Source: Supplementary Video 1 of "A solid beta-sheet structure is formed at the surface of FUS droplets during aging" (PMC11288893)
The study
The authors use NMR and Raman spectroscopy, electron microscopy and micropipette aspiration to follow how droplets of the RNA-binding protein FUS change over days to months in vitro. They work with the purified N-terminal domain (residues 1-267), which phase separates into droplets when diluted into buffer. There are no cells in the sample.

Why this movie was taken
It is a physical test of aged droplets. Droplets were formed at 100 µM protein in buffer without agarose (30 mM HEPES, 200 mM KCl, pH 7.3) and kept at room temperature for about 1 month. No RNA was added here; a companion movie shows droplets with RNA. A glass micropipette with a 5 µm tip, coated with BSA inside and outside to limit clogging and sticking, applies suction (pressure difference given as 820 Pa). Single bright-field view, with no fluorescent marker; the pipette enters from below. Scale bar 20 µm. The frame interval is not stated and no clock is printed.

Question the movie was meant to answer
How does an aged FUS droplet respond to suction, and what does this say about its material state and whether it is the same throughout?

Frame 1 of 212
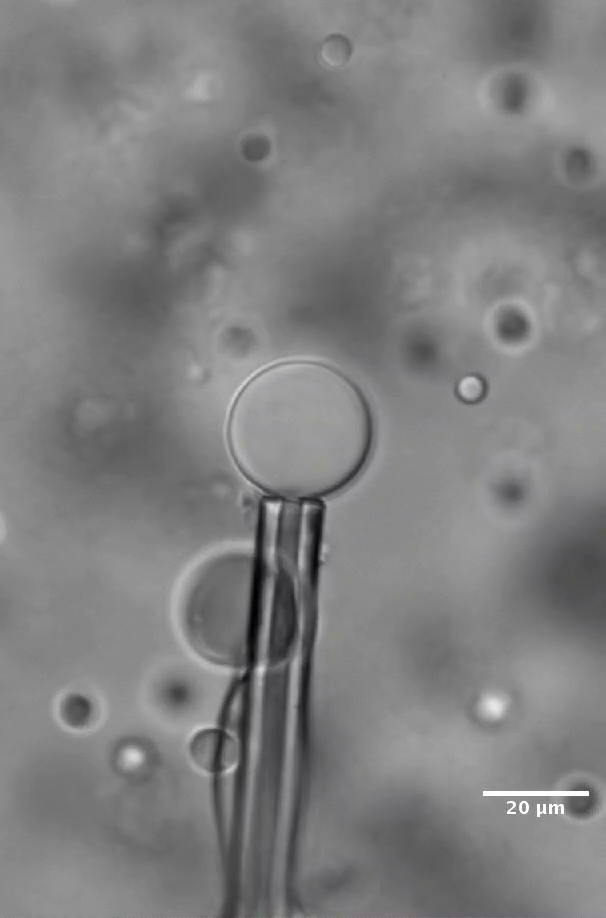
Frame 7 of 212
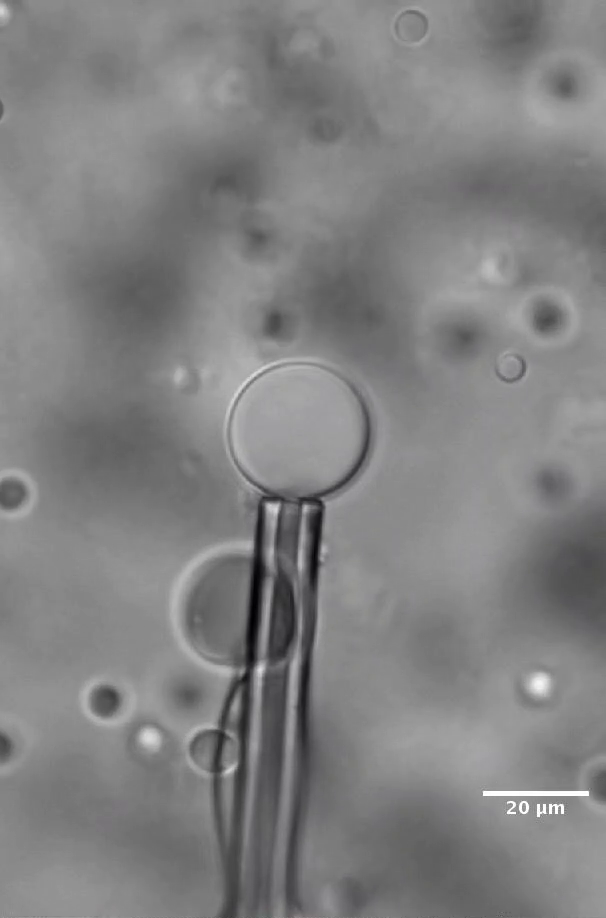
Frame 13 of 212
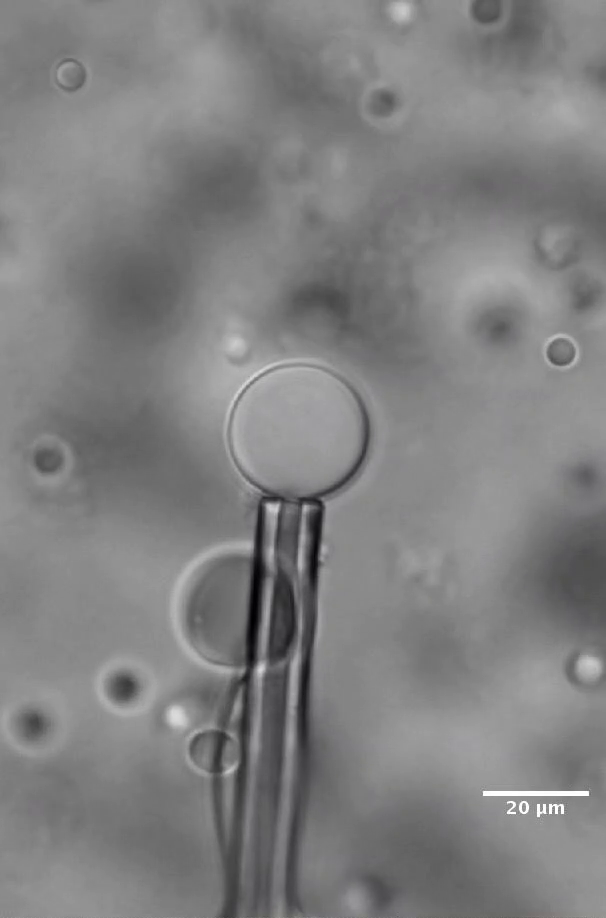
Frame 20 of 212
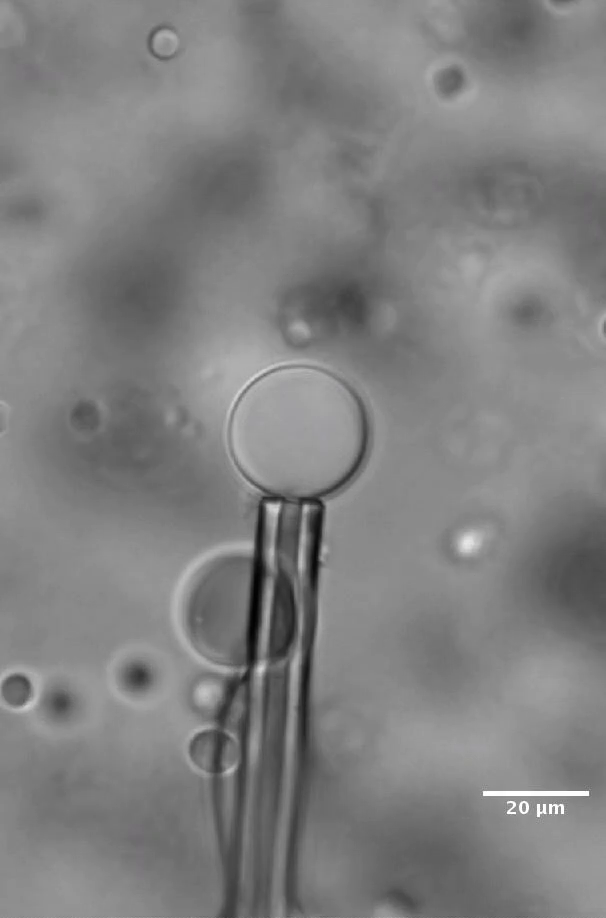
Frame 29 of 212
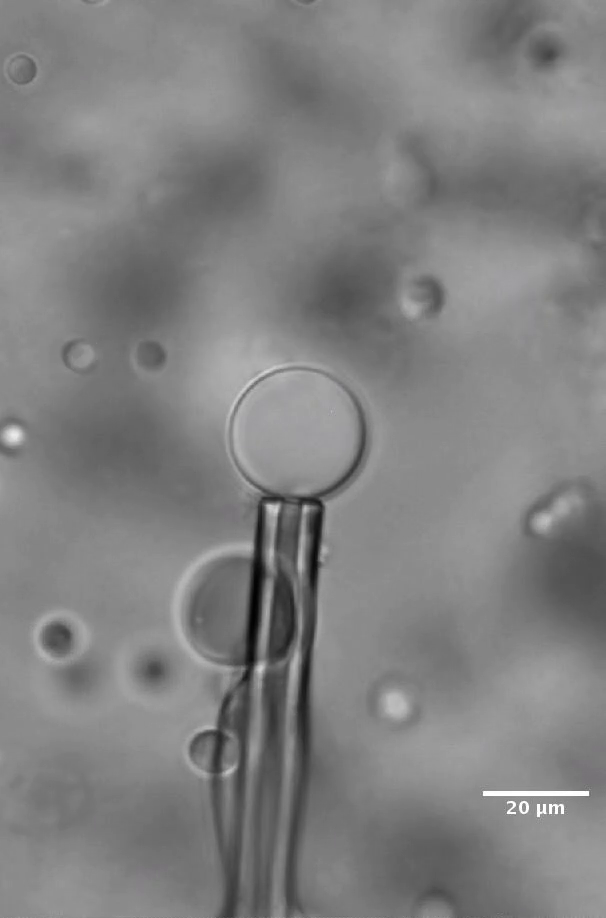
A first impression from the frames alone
The wrinkling skin may be built during shrinkage, like a drying crust, rather than being fully present at the start. Frames: the held droplet shrinks as a smooth sphere until about frame 49, losing roughly 14% of its area (about 27 to 25 µm across). Its width then stops falling and the surface folds. A finished inextensible skin should wrinkle at the first loss of area, and none is seen. Established: drying colloidal drops first shrink isotropically, then buckle once material collects at the retreating surface as a crust. Inference: soluble FUS chains may leave while cross-linked or fibrillar FUS stays behind and is concentrated at the interface until it bears load. The larger neighbour shrinks by a similar total volume without folding. This could mean that crusting needs the faster loss seen under suction, or that the neighbour holds less insoluble protein. The alternative is a pre-existing skin that is soft under small compression.

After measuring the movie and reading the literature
Aged FUS droplet shrinks smoothly before its skin crumples
In the one filmed case, a month-old FUS protein droplet under suction lost about a fifth of its volume with a smooth free surface before its width locked and it crumpled; this fits an existing surface layer being squeezed until it bears load better than a crust formed from nothing, but the film cannot prove either.

What is missing comes first: this is one held droplet in one unlabelled film, with no second no-RNA movie. Layer thickness, suction rate and reversibility cannot be tested here.

Month-old FUS droplets are described as liquid inside and solid at the surface. The first reader noticed that the sucked droplet stays smooth for a while and proposed that the skin forms during shrinkage, like a drying crust.

The delay is seen (1 of 1). From frame 1 to 49 diameter falls from 26.46 to 24.40 µm, about 15% of area and 22% of volume. The free outline stays round and dome texture rises only from about frames 46-50. Width then stops falling, at 25.2 µm from frames 53 to 133, while height continues down. But the first indentation is at the pipette mouth, from about frames 27-31.

The neighbouring droplet is slightly smaller, not larger. It shrinks from 24.1 to 20.3 µm (about 40% in volume) with steady outline roughness and no visible fold, at only about 1.4 times lower early rate. A rate-dependent crust is thus strained. Caution: its face texture does creep up from 2.2 to 6.7, probably from edge and shaft entering the mask, and its lower-edge curvature changes; hidden or shallow folds are not excluded.

The proposed logic, that a finished skin wrinkles at first loss of area, holds only for a tensionless, inextensible skin. Aged crude-oil drops already carrying an interfacial layer retract smoothly, stiffen, then crumple; drying drops that build a shell look similar. Shape alone cannot separate them. The paper helps: Raman borders differ in 1-month droplets without suction, and the RNA droplet does not fold (1 of 1). Rim depth rises early then falls before folding, which supports neither side firmly.

I favour compaction of an existing, compressible surface layer (about 55%). A threshold-pressure soft shell (18%) and a crust accreted during shrinkage (17%) remain open. The mechanism is inference.

The paper reports collapse and crust but its Fig. 3e jumps from smooth at 0 s to folded at 10 s. Its reporting summary says aspiration was measured once on multiple droplets. I found no mention of the threshold, width arrest or shrinking neighbour. That shrinkage sits awkwardly with an exchange-blocking shell, but another shaft-bound droplet barely changes, so I claim nothing general. Imaging a β-sheet dye through suction, re-inflating before folding, and shrinking a droplet without suction would decide.

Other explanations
1. Crust accreted during shrinkage (first reader), about 17%. For: smooth-then-buckled sequence matches drying drops (PMC11892344); early rise in rim depth. Against: border chemistry exists without suction; rim depth falls before folding; the neighbour shrinks nearly as fast and further without visible folding (1 of 1), straining a rate argument. Not excluded; its different content of insoluble protein is untestable here.
2. Finished soft shell, folding delayed until the suction pressure exceeds a threshold, about 18%. For: mouth-first folding; neighbour, without direct suction, does not visibly fold. Against: must allow 15% smooth area loss, so must be soft; shades into the best explanation.
3. Surface layer slides into the mouth until it jams, about 7%. For: mouth-first folding. Against: no tongue or meniscus seen in the lumen, but contrast is too poor for a valid negative.
4. Focus or optical artefact, about 3%. Against: width arrest with continuing height loss, and a crumpled remnant.
Separate, unresolved: why unsuctioned droplets shrink. Two attached dots dim (right dot 198->114 px half-maximum area, contrast 128->56; the tip-side dot 97->51 contrast), consistent with dissolution or defocus. Against general dissolution: a roughly 9 µm shaft-bound droplet stays at 9.25-8.87 µm, so among shaft-bound droplets large enough to size, 1 of 2 shrinks clearly. Four bystanders in the RNA movie do not shrink, over seconds only.

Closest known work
Nearest overall: PMC11288893 (source, opened in passages): same droplet, collapse and crust. Left as new: smooth phase with its numbers, mouth-first indentation, width arrest, shrinking neighbour (1 droplet each).
Nearest mechanics: PMC10666541 (opened in passages): aged crude-oil pendant drops retract smoothly, stiffen, then crumple; adsorbed layer present beforehand, but oil/brine, not a condensate.
PMC11892344 (opened in passages): drying graphene-oxide drops, isotropic retraction then buckling; shell built at the retreating interface by evaporation.
PMC12479745 (opened in passages): full-length FUS condensates gain a stiff edge at 4-8 h; no shrinkage test.
PMC10533390 (opened in passages): hnRNPA1 LCD condensates form a ThT-positive rim; no collapse.
PMC9396703 (abstract only): actin shells templated on condensates; engineered.

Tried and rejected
Circle fit to the neighbour's dark edge failed (10-18 µm jumps); replaced by halo fit and contour. Band-based width and top hit search limits; not used. Circle fit to the small droplet was unstable; replaced by bright-edge distance, whose dark-edge version is about 6.6-7.0 µm with one misfit of 9.25. Polar contour leaves the held droplet after about frame 150; later values not used. Neighbour texture test is confounded by edge, shaft and a passing blob; its lower-edge curvature (50 px at frame 1, mostly 32-39 px later, misfits at frames 25 and 206) is too noisy and suggests a local shape change that I cannot interpret. Lumen kymograph uninformative. Rim optics inconclusive. Scale-bar detection failed once. Nine of ten searches used; no earlier smooth-then-crumple test of a protein condensate found.

